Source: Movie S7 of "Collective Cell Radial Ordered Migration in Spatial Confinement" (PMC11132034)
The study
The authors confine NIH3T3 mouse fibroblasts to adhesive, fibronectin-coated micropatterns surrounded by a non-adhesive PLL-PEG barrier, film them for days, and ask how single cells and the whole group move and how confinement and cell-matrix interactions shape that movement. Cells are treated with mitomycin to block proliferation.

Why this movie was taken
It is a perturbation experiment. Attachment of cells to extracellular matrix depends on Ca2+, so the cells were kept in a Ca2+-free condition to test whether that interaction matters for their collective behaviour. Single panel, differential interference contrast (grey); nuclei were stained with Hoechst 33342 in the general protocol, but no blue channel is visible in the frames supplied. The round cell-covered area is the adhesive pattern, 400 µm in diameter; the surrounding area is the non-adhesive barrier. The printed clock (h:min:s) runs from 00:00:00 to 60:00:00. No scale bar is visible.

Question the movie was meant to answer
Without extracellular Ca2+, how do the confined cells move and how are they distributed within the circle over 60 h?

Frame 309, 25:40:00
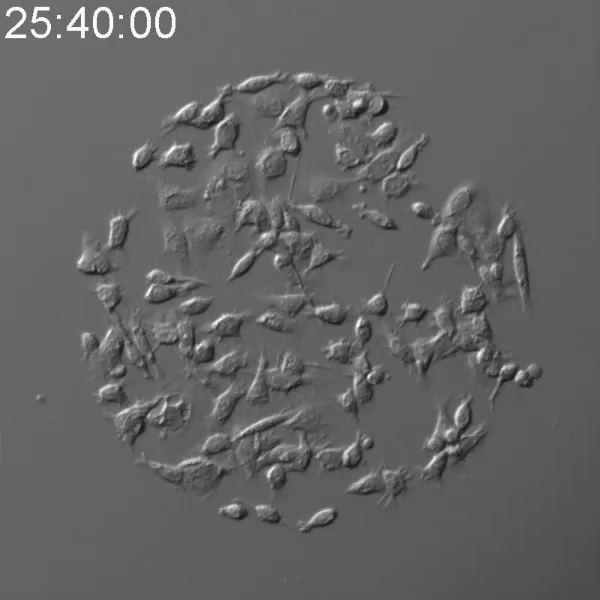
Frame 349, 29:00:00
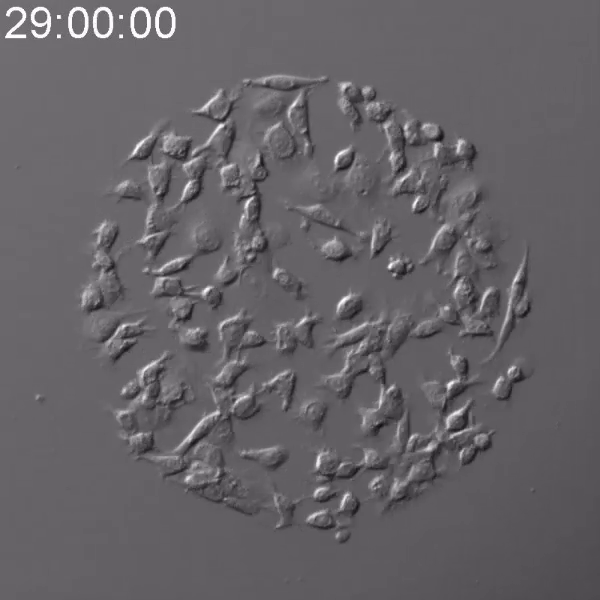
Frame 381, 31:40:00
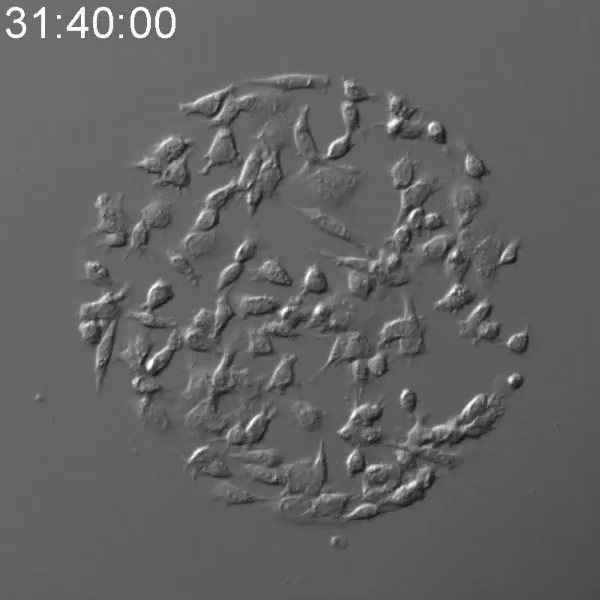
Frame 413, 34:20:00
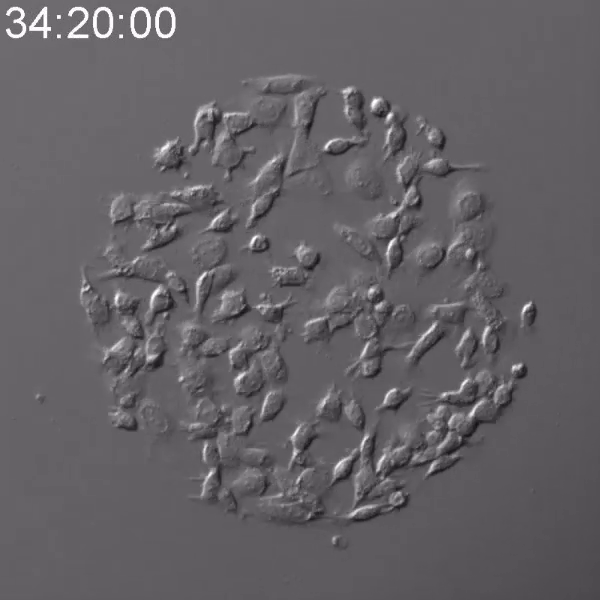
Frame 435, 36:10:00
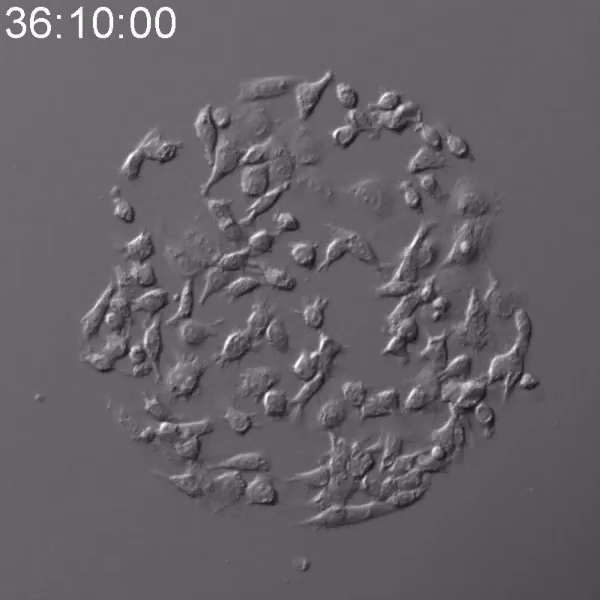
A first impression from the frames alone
The inward gathering of the ordinary-medium island does not appear, though the cells remain motile. Frames: central matrix repeatedly empties and refills, and at 60 h the centre carries a flat layer with no raised crowd. The earlier notes report that on the same pattern in ordinary medium the central third becomes about three times as dense as the outer zone by 40 h, with slower local movement. Inference: motility alone is not enough for gathering. It may need force-transmitting cadherin contacts, stable matrix grip, or an intact starting layer.

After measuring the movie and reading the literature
Without calcium, crowded fibroblasts do not gather inward
In the one calcium-free disc filmed, fibroblasts kept moving but were not gathered in the middle at 60 hours, unlike in two of two discs with calcium; the paper already reports and plots this, and a weak inward drift appears in the last six hours.

Fibroblasts held on a sticky disc in ordinary medium slowly crowd into its centre. The first reader noticed that this crowd does not form when calcium is left out, although the cells keep crawling. That holds in 1 of 1 calcium-free islands, against gathering in 2 of 2 islands with calcium. What causes it was not tested: there is no integrin or cadherin block, no washout and no repeat island.

In Movie S1, nuclear density in the central third over that in the outer third rises from about 1 at 24 h to 3.3 at 40 h and 4.6 at 60 h. Movie 7 carries no nuclear channel, so I used the nuclei the authors plotted from the same island. Their ratio is 0.75 at the start and 1.16 at 60 h, inside the 0.47-1.67 expected of random scatter; a mild central rise is not excluded. Surface texture agrees: the centre becomes about twice as rough as the rim in both calcium-containing movies and stays near 0.9 without calcium. Motility is not lost. Central speed is 18-28 um/h, whereas in S1 the crowded centre slows to about 5, although poor matching may inflate the calcium-free speeds. Radial order is indistinguishable from zero in the three windows sampled from 12 to 42 h, against about 0.5-0.7 in S1. The centre does not empty: bare ground there never exceeds 15%.

The likeliest reason is that cells without calcium retract into separate, poorly spread bodies and cannot pull persistently on matrix or neighbours. The authors favour the matrix. Calcium removal also disables cadherins, and in confined rat fibroblasts EGTA is reported to weaken cell-cell contact while leaving single-cell traction unchanged; yet 3T3 cells are described as lacking clear junctions. The movie cannot separate these.

The result is in the paper. The text reports 'evident inhibition', and Figure S11 plots density, velocity and radial order. It is not new.

One detail goes beyond the text I read. From about 53 h the cells flatten again, and at 54-60 h order turns inward in the middle and outer zones (about 0.22). Figure S11b shows a late band too. Gathering may be delayed rather than abolished. Against this, the outer zone was already weakly inward at 48-54 h while the centre moved outward, the published map shows a weak rim band from about 10 h, and no central excess had formed by the end. Returning calcium at a set time and filming beyond 60 h on several islands would decide it.

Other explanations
Rivals 1 and 2 divide the contact-loss explanation; none was tested directly.
1. Loss of matrix-mediated pull (the authors' reading). For: retraction and poor spreading; their model without the matrix force stays uniform (text). Against: EGTA left single-cell traction unchanged in rat fibroblasts (PMC8478414), though in another line. About 0.35.
2. Loss of cadherin contacts. For: Ca2+ dependence of cadherins (established knowledge); EGTA reduces cell-cell adhesion in confined rat fibroblasts. Against: 3T3 cells lack clear junctions and stain weakly for E-cadherin, and the authors' simulations do not need adhesion. N-cadherin was not stained. About 0.25.
3. General ill health or Ca2+ signalling loss. For: rounding and long retraction. Against: speed persists, 116 nuclei at 60 h versus 124 at 0 h, cells re-flatten. About 0.25.
4. Different starting state, cell number or island-to-island variation. For: 1 island; S1 starts unspread, Movie 7 spread. Against: similar counts (134 versus 124), and S6 starts spread yet gathers. About 0.10.
5. Artefact or unequal analysis. For: hand-transcribed dots versus automatic peaks. Against: the same texture measure separates Movie 7 from both S1 and S6. About 0.05.

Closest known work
- PMC11132034 (opened; the source and the nearest): same experiment, same result, with density map and kymograph. What is left beyond its text is only the link between late re-flattening and late inward order, on 1 island; the band itself is plotted.
- PMC8478414 (opened at matching passages; nearest other paper): rat embryonic fibroblasts in circles; condensation to the centre on soft substrate; EGTA at 24 h weakens cell-cell adhesion and changes boundary alignment without changing single-cell traction. Differs: alignment on rigid substrate, not density over time; different line; 3T3 described as lacking clear junctions.
- PMC11549968 (opened at matching passages): NIH3T3 collective stacking in microcavities involves beta-catenin, Cx43 and integrin alpha5beta1. Differs: 3D cavity with proliferation; no Ca2+ removal found in the passages read.
- PMC4094514 (abstract opening only, not opened): divalent cation type tunes fibroblast attachment strength. Differs: single spread cells under shear.

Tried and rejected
- Coverage by texture at 3x background saturated near 1 in every movie; replaced by a stricter bare-area test.
- A first PIV run returned no output; replaced by a faster version.
- Sparse single-frame PIV was too noisy for radial drift in Movie 7 (it gave outer inward drift of 1.73 um/h at 20-30 h and 0.17 at 50-60 h); 6-h averages used instead. These cover 5 windows of Movie 7 and 1 of S1, not the whole films; 15 zone-windows were tested in Movie 7 without correction, and 4 excluded 0 (3 inward, 1 outward).
- Direct nuclear counting in Movie 7 is impossible without a blue channel; Fig S11a dots used, 0 and 60 h only.
- S1 nuclei were counted automatically (117-146 over time); stacked central nuclei are probably undercounted, which would make 4.64 conservative.

